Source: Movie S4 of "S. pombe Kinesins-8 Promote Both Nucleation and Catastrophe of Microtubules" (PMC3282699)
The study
The authors examine how two kinesin-8 motor proteins, Klp5 and Klp6, influence microtubules, using purified proteins in vitro and live imaging of S. pombe cells with either gene deleted.

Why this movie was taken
It is the klp5 deletion example in a set that also includes wild type and klp6 deletion strains. Living cells express GFP fused to alpha2-tubulin (Atb2), so microtubules appear bright on a dark background in a single greyscale channel. Wide-field fluorescence at 25°C; according to the methods, time-lapse images are maximum intensity projections of 8 Z-sections 0.6 µm apart. The caption gives one frame per 4 s, but the printed clock runs from 0 to 1192 s over 150 frames, about 8 s per frame. Pixel size is stated as 0.107 µm; the length of the scale bar is not stated.

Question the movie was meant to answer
How do interphase microtubules behave over time in cells lacking Klp5, including how long their tips stay in contact with the cell end, and how many microtubule arrays does a cell contain?

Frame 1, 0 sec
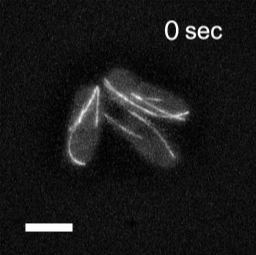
These three rod-shaped fission yeast cells are in interphase, each with a few microtubule arrays along its long axis and no spindle. GFP-Atb2 is built into the polymer, and the haze filling each cell is mostly unpolymerised tubulin. In wild type, known from other work, antiparallel microtubules overlap at their minus ends near the nucleus, while plus ends grow toward the cell ends, pause there briefly and undergo catastrophe. This positions the nucleus and delivers polarity factors to the tips. Klp5 and Klp6 form a plus-end-directed kinesin-8 complex thought to promote that catastrophe, so the test is whether tips lacking Klp5 linger at the cell end and whether array number changes.

The arrays are already long. In the upper cell one bundle spans nearly end to end and its far tip bends along the cortex, while a second array crosses it and reaches the same end with a straight tip. In the left cell a microtubule curls around the rounded end, as expected if polymerisation continued after contact, and two filaments converge at the opposite end. The lower cell holds two fainter arrays. Brighter stretches probably mark overlaps, so I count roughly two or three arrays per cell, though projection can merge them. One frame cannot show dwell time.

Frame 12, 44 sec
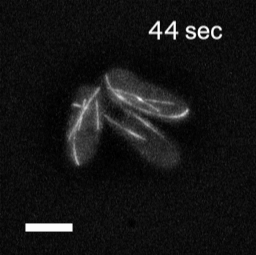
Without Klp5, microtubules still undergo catastrophe, but some tips stay at the cell end. In the upper cell, the long bundle's tip remains curled along the far cortex for the full 44 s. The second array's tip stays there until about 28 s, then shrinks back, while its opposite end and a third, short filament both elongate. The bright spot where these two meet is probably an overlap. In the lower cell, the longer microtubule shrinks steadily from near its end after about 8 s, so other factors or cortical compression can probably trigger catastrophe without Klp5.

The left cell's curled tip persists to about 28–36 s, then shortens and straightens, as expected if elastic bending is released. At its opposite end, one of the converging filaments withdraws while the other holds. Short microtubules also appear beside the long bundle from about 16 s, one lying crosswise, suggesting new nucleation, perhaps by γ-tubulin, though movement of older filaments is possible. These raise this cell's apparent array count.

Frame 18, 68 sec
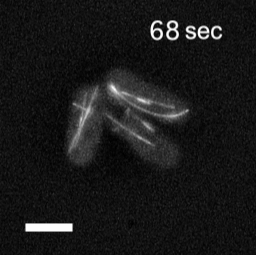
Klp5-deficient cells continue to show selective microtubule loss alongside prolonged tip contact. In the upper cell, the long bundle still touches the far cortex at 68 s, while its opposite tip holds until about 60 s, then drops back from the cell end. The bright overlap shifts toward that end, possibly because growth against the far cortex pushes the bundle backward once the near side gives way. In the second array, the retreating filament shortens almost to its bright overlap, while the filament beside it remains, so disassembly is limited to individual microtubules.

The left cell loses an entire filament: it shrinks to a stub by 60 s and is gone by 64 s, probably a catastrophe without rescue, lowering the visible count. The tip formerly curled at its end also withdraws, while a neighbour extends along the side. In the lower cell, one filament elongates as the other shortens, showing that growth and shrinkage coexist in one cytoplasm. A faint short filament there may be newly nucleated.

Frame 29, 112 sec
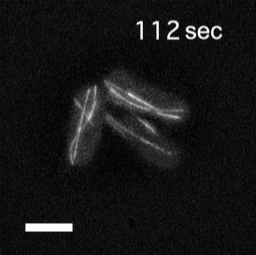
Without Klp5, a tip at the cell end stays for a long time before catastrophe, but catastrophe still comes. In the upper cell, the long bundle's curled tip stays at the far cortex through 96 s, then straightens and has drawn back slightly by 112 s. Contact therefore lasted at least 96 s, a minimum because it began before the movie. Meanwhile a thin filament regrows from the bright overlap and reaches the near end by about 88–96 s, probably a rescue or new growth from the overlap. In the second array, the bright stretch lengthens, as expected if one microtubule grows along another, while the thin tip advances to the far end.

In the left cell, two filaments grow into the lower end and converge there. Another filament splays from the main bundle, so the higher array count could reflect separation rather than nucleation. In the lower cell, the long filament keeps growing toward the far end, while the faint short one disappears by about 84 s, either depolymerised or out of focus.

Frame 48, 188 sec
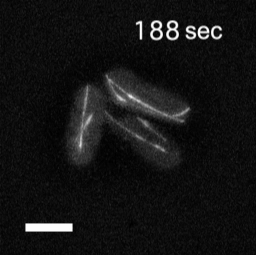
Several microtubules switch to shrinkage after prolonged end contact, while others keep growing. In the upper cell, the original long bundle loses its far filament: having left the cortex, it shrinks past mid-length by about 140 s, leaving its bright overlap and a short filament near the near end. The thin filament at the far end belongs to the second array. It reaches the cortex by about 136–140 s and bends along it by 188 s, so polymerisation probably continues under contact, while a straighter filament of the same array grows up beside it. This array is now the long bundle. Its near-end filament leaves the cortex by 152 s and shrinks toward the overlap until 164 s, then regrows to the end by 188 s, probably after rescue at or near the overlap.

In the left cell, one filament bows against the upper end through 152 s, as expected for compression, then shrinks to a stub. The lower tips persist until about 164 s before withdrawing, and the crosswise filament vanishes, leaving roughly two visible arrays. In the lower cell, the long filament contacts the far end from about 136 to 164 s, then shrinks as its neighbour elongates.

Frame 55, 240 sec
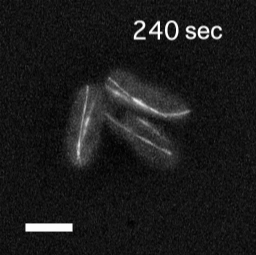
Microtubules lacking Klp5 again show sustained end contact, even as one neighbouring filament shrinks. In the upper cell, two filaments of the long bundle diverge at the far end: the curled one stays against the cortex for the whole 52 s, about 100 s of contact so far, whereas the straighter one shortens after about 200 s and is no longer distinct at 240 s. Because both share one cell end, catastrophe probably depends on each tip's own state or load. The bright overlap shifts toward the far end. The near tip is slightly withdrawn from about 210 to 240 s, so pushing from that end is uncertain, and overlap growth could contribute.

In the left cell, the upper tip of the main bundle also holds contact throughout, while the opposite tip regrows to the lower end by about 220 s. The stub extends a faint filament toward the upper end, consistent with rescue or new growth, so two arrays remain. In the lower cell, the long filament keeps its near-end contact and elongates modestly at the other end. Sampling slows to 10 s after 200 s, so brief withdrawals could be missed.

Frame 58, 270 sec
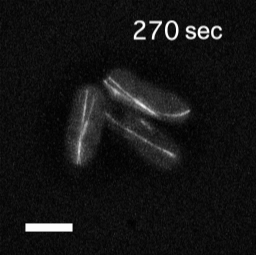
Without Klp5, tips again linger at the cell end while a neighbouring filament in the same bundle disassembles. In the upper cell, the long bundle's curled tip remains against the far cortex at 270 s, about 130 s after it arrived there. The straighter filament beside it appears to keep shortening: the thick stretch of the bundle retreats from the bend until about 260 s, leaving a thinner filament, probably a single microtubule, as the remaining link to the far cortex. At the opposite end, the short filament left from the original bundle becomes sharp up to the cortex, so both arrays now touch the near end.

In the left cell, the main bundle's upper tip draws back slightly after 250 s, ending its long contact, while the stub's filament advances toward that end and the lower tips hold. In the lower cell, the short filament loses most of its far portion after 250 s, as the long one creeps toward the far end. Each cell still shows roughly two arrays.

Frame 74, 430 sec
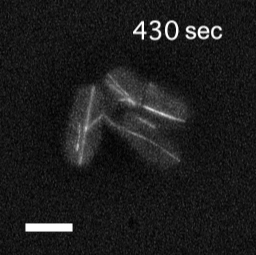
Without Klp5, tip contacts last very long, while the arrays now reorganise. In the upper cell, the curled tip holds the far cortex until about 300 s, roughly 160 s after it arrived, then shrinks and is gone by 350 s. The thick bundle then advances into the vacated end and nears the cortex by 430 s. Its trailing end moves the same way, and only a thin, faint stretch lies behind it from about 400 s, so sliding at the overlap may add to growth. The original bundle's remnant also moves: its bright overlap shifts about 1.6 µm inward between 270 and 390 s while its filament touches the near end, as expected if growth there pushes it. The long near-end filament keeps its contact throughout. A small new piece shows at the lateral cortex by about 400–420 s.

In the left cell, one upper-end filament disassembles while its neighbour persists at that end. From about 320 s a side branch grows out of the bright spot on this array and reaches the lateral cortex, suggesting nucleation on an existing microtubule, or a filament splaying away. With a separate short piece, the count rises to about three.

In the lower cell, the long filament holds both ends and bows slightly, probably under compression, as its short neighbour elongates.

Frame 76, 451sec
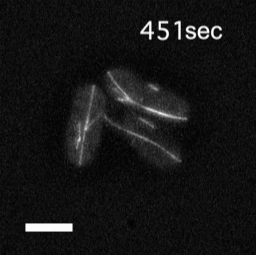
Without Klp5, the upper cell's thick bundle keeps advancing and reaches the far cortex, where its tip bends slightly by 451 s, as expected if polymerisation or sliding continues against the cell end. A thin filament still joins its trailing end to the near-end array, so the two halves have not separated; the apparent break at 430 s coincides with a blurred frame. The long near-end filament holds its contact, while its neighbour, part of the original bundle's remnant, fades through disassembly or by leaving focus. The short microtubule piece at the lateral cortex, already faintly present before 430 s, sharpens and lies more along the cell axis from 440 s, so it was probably not nucleated in these 20 s. It raises the visible array count.

In the left cell, the main array still touches both ends, and the bright spot on the short array shifts toward mid-cell, possibly a moving overlap. The lower cell's long filament remains bowed between both ends, its short neighbour little changed, so these contacts persist.

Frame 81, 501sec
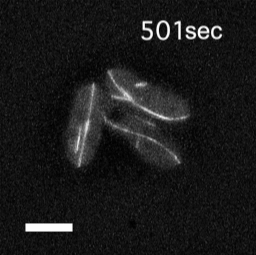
Without Klp5, microtubules held against the cell ends keep bending, as expected if plus ends go on polymerising under load. In the upper cell, the thick bundle bows and its tip turns progressively along the far cortex, with no withdrawal over these 50 s. The near-end filament also holds its contact. The thin link between them becomes more continuous and brighter, perhaps through growth along it, while the short branch at their junction extends toward the near side. The short piece at the lateral cortex drifts toward the near end and changes angle by 501 s, suggesting a mobile microtubule rather than one fixed to the cortex.

In the lower cell, the long filament becomes more strongly S-shaped and bends at the far end, consistent with compression between both ends. Its short neighbour fades, and a crosswise piece appears by about 491 s, either newly nucleated or entering focus.

The left cell's side branch disappears by 471 s, probably by disassembly or by closing onto the main array, whose tips hold both ends. About two arrays remain there.

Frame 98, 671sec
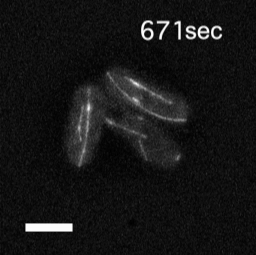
Without Klp5, all three cells now lose filaments after long end contact, and two rebuild them. In the upper cell, the curled tip holds the far cortex until at least 541 s (about 90 s), then shrinks and straightens by 561 s. After about 581 s it regrows and bends on the cortex again by 671 s, probably after rescue near the thick overlap. The opposite tip keeps near-end contact throughout, but its neighbour shortens to a stub and the side branch disappears. The short lateral piece elongates mainly toward the far end, so it is a dynamic second array.

In the left cell, the upper filament shrinks to the overlap by 561 s and a faint one returns by 671 s. The overlap moves upward as the lower tip holds, perhaps pushed by growth there.

In the lower cell, the S-shaped filament bends further and holds the far end until 591 s, about 240 s after settling there. By 601 s it has sprung nearly straight and a short bright piece is left behind at the cell end, which suggests that it snapped near its bent tip and released stored bending; local disassembly between overlapping microtubules would look similar. The straightened filament then shrinks toward mid-cell, while the end piece persists and the crosswise one lengthens.

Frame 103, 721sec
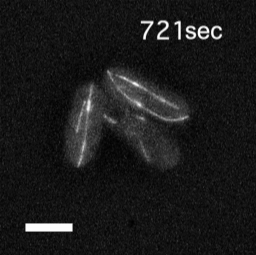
Without Klp5, the upper cell keeps growing microtubules that are already loaded, while the lower cell loses most of its long array. In the upper cell, the far tip curls further along the cortex through 721 s, and the near-end tip has shown no withdrawal since at least 451 s, roughly 270 s of contact. The second array lengthens at both ends from its bright middle, as expected for opposed plus ends outside an antiparallel overlap. A short branch at the long bundle's overlap splays out at 691 s, then swings back alongside it, probably by crosslinking.

In the left cell, the regrown upper filament reaches the cell end by about 691–721 s while the lower tip holds; the side filament's lower end shortens.

In the lower cell, a gap opens in the long filament by 701 s. The mid-cell part shrinks away by 721 s, leaving a near-end stub. Severing is possible, but so is catastrophe of one of several overlapping microtubules. The far-end piece also vanishes by 711 s, whereas the crosswise one persists.

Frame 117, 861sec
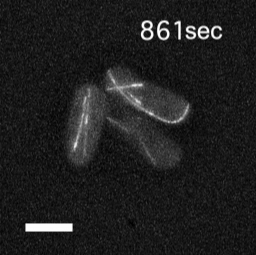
Without Klp5, the upper cell's long bundle keeps both ends in contact while its tip curls farther around the far cortex. The far tip has held for about 190 s since 671 s and the near tip for roughly 410 s, consistent with continued growth under load.

The second array reaches the far end by about 761–771 s, then disassembles from both ends, mostly between 781 and 841 s. A faint branch lies beside the long bundle's near part by about 731 s and is joined to the second array's bright overlap at 741 s; it then bridges the two arrays and reaches the opposite lateral cortex by about 841 s. Nucleation on either microtubule, probably by γ-tubulin, fits, but its end of origin is unclear and a splayed filament is possible. The branch outlives the second array, keeping the array number up; a short filament also splays from the long bundle's overlap.

In the left cell, the main array's lower tip holds the end until about 761 s, then withdraws as its overlap moves back toward mid-cell, supporting the earlier pushing idea. The side filament elongates. In the lower cell, the near-end stub and a separate filament lengthen until they nearly meet, rebuilding a long array.

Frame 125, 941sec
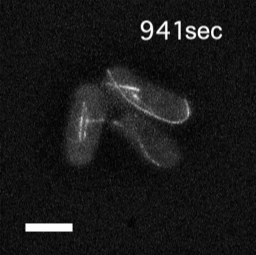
Without Klp5, the upper cell's long bundle keeps growing against the cell end: its far tip curls farther around the cortex (about 270 s of contact since 671 s) while its near tip stays put (roughly 490 s). The branch left by the lost array now looks like an array of its own, with thin filaments on either side of a bright, probably overlapping middle. It pivots toward the long axis and extends a filament toward the far end by about 891–911 s, which then shrinks by 941 s. The short splayed filament shortens to a spot.

In the left cell, both arrays lose length at both ends, the upper part mainly after 911 s, as catastrophe outpaces growth. Meanwhile a new filament appears crosswise from the main array's bright overlap by about 901–911 s and reaches the lateral cortex by 941 s, probably nucleated on that microtubule.

In the lower cell, the far filament extends and bends along the end, but the near-end piece shrinks to a remnant, reversing part of the rebuilding.

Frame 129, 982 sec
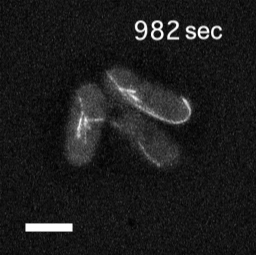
Without Klp5, the upper cell's long bundle keeps both ends loaded: the near tip has held for about 530 s and the curled far tip for about 310 s, with its last stretch slightly farther around the cortex. From about 962 s that stretch is brighter than the rest of the curl, perhaps a second microtubule growing along it. The array also recruits polymer elsewhere. The remnant spot at its overlap lengthens into a streak, and a thin filament runs beside the bundle toward the far end from about 952 s before merging with it by 982 s, probably regrowth from the overlap followed by crosslinking. The independent array instead loses its filament to the lateral cortex by 962 s. Its bright middle shortens and shifts to touch the long bundle, so it may soon be hard to count separately.

In the left cell, the side array's upper filament regrows from about 962 s, probably after rescue at its overlap, while the main array's crosswise filament keeps lateral cortical contact. In the lower cell, the far filament holds the end with little change, as the near-end remnant fades by disassembly or loss of focus.

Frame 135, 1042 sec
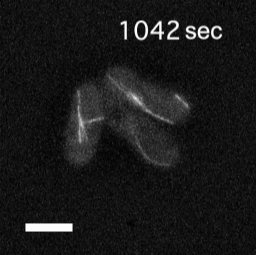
Without Klp5, the upper cell's microtubules grow so far around the cell end that the long bundle apparently breaks. Its curl is continuous at 1002 s, giving at least 330 s of far-end contact since 671 s. By 1012 s a gap has opened at the sharpest bend, and the detached tip piece, about 2.5 µm long, has straightened against the cortex, as expected if stored bending energy is released. Local depolymerisation or separation of overlapping microtubules remains possible. Both sides of the gap lose some polymer by about 1022 s, the fragment keeping mainly its brighter tip stretch, then change little, so the cut did not trigger complete disassembly. The near tip still reaches its end at 1042 s, though fainter. The short independent array bends into a hook by 992 s, then disappears or merges by 1012 s, so the loose fragment now inflates the array count.

In the left cell, the side array's upper filament regrows nearly to the end, while the crosswise one holds the lateral cortex; the two arrays draw together at its base. In the lower cell, the far filament lengthens and bends along the end, showing growth continuing after contact.

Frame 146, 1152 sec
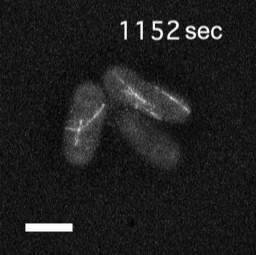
Without Klp5, several long-lived contacts finally end in catastrophe. In the upper cell, the near-end tip withdraws by 1062 s after at least 590 s, and that filament shrinks toward mid-cell. The bright overlap meanwhile swings away and sends a new filament to the near end by about 1082–1102 s, which suggests the independent array had merged rather than disappeared. By about 1112 s the old bundle's far portion is visibly separate, and its far tip shortens by 1152 s. The far-end fragment survives and lengthens, to about 3.3 µm by 1142 s, mostly inward along the lateral cortex. Its inward end is the original plus end, which had already curled past the cell end, so continued plus-end growth is enough to explain this. The broken end also creeps back to the far end and the middle is brighter, so a second, overlapping microtubule may be present too.

In the left cell, the upper filament shrinks to a stub between about 1102 and 1132 s, while the crosswise array lengthens, spans the cell's width and slides one tip along the cortex.

The lower cell's far filament holds the end until about 1082 s (some 140 s), then disassembles. No clear microtubule remains at 1152 s, though a faint one could be out of focus.

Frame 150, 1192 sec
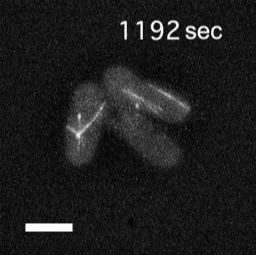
Even without Klp5, the upper cell's newer array undergoes catastrophe. The filament that reached the near end by about 1082–1102 s pulls away by 1162 s and shrinks to its bright overlap by 1172 s, after roughly 60–80 s of contact. The old bundle's far portion also fades, leaving a bright spot beside the lateral cortex, possibly a stable overlap remnant. In contrast, the broken-off fragment keeps its far-end contact, now about 180 s since the break, and extends slightly inward along the cortex, so it persists as a separate array.

In the left cell, both crosswise tips hold the lateral cortex while the middle dips into a V where it meets the other array's remnant. Growth at blocked ends probably buckles it at a crosslinked junction, though a pull by that array is possible. The remnant's bright upper tip moves away from this junction, as a faint filament extends toward the lower end.

The lower cell still shows no clear microtubule, so rebuilding is not yet visible.

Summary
Interphase fission yeast arrange microtubules in antiparallel arrays whose plus ends grow to the cell ends and switch to shrinkage. Kinesin-8 is thought to promote that catastrophe. Without Klp5, tips repeatedly lingered and bent at the ends, as expected if polymerisation continued under load, but catastrophe still occurred. In the upper cell, the original long bundle shrank back from the far end after 96 s; the second array's tip then reached that end by about 140 s and held it for about 160 s. A later near-end contact lasted at least 590 s, to 1062 s. From 671 s the far tip regrew around the cell end until a gap opened at the bend by 1012 s. In the lower cell, a filament bowed between both ends, then sprang straight between 591 and 601 s, leaving a piece at the end, and gave way to partial rebuilding. No clear microtubule remained there by 1152 s. The left cell alternated loss with regrowth from bright, probably overlapping regions, and ended with a crosswise array buckled into a V. No spindle appeared.

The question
Partly. Microtubules stayed dynamic, but contacts were often long: at least 96 s initially, then about 160 s (140–300 s), about 240 s (lower cell, 350–591 s), about 330 s (left cell, 430–761 s; upper cell, 671–1002 s) and at least 590 s (to 1062 s). Some lasted only tens of seconds. The frames at 188, 501 and 941 s show the bent tips. Several values are minima, and 10 s sampling after 200 s could hide brief withdrawals. The companion wild type, filmed for only 200 s, has contacts of about 65–80 s without strong bowing, so the shorter contacts here are not clearly abnormal; the longest ones exceed anything that film could show. The companion klp6 deletion also bows a filament into an S between both ends. Longer dwell without Klp5 or Klp6 is reported elsewhere (PMC6216294). Cells usually showed about two arrays, ranging from one to three, with none clear in the lower cell at 1192 s. Wild type is usually reported to have three to five bundles (PMC6468777), and the companion wild-type cells show about two to four. This looks low, but projection merges bundles and three cells are too few to settle it.

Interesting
First, bent microtubules apparently broke twice: the lower cell's bowed filament near its tip by 601 s, and the upper cell's curl at its sharpest bend by 1012 s. The upper fragment persisted and lengthened inward, as its original plus end pointed that way. Overgrowth might thus create new arrays. I am moderately sure of both breaks, less so of whether a second microtubule joined the fragment. Faster imaging with plus-end (Mal3) and γ-tubulin markers would separate breakage from sliding or local depolymerisation.

Second, the left cell's crosswise filament, appearing from the main array's overlap by about 901–911 s, grew to span the cell and buckled where it met the other array. Nucleation on an existing microtubule and crosslinking could misorient growth. The geometry is clear but the mechanism is a guess. Imaging γ-tubulin and the crosslinker Ase1, with laser cutting of one arm, would test it.

Third, neighbouring tips at the same end had different fates: around 200–270 s one shrank while another held. Catastrophe may depend on tip age or load as well as the shared cytoplasm. I am fairly sure of the difference, not its cause. Tracking many tips by age and curvature, with Mal3 and Tip1 levels, would test this.

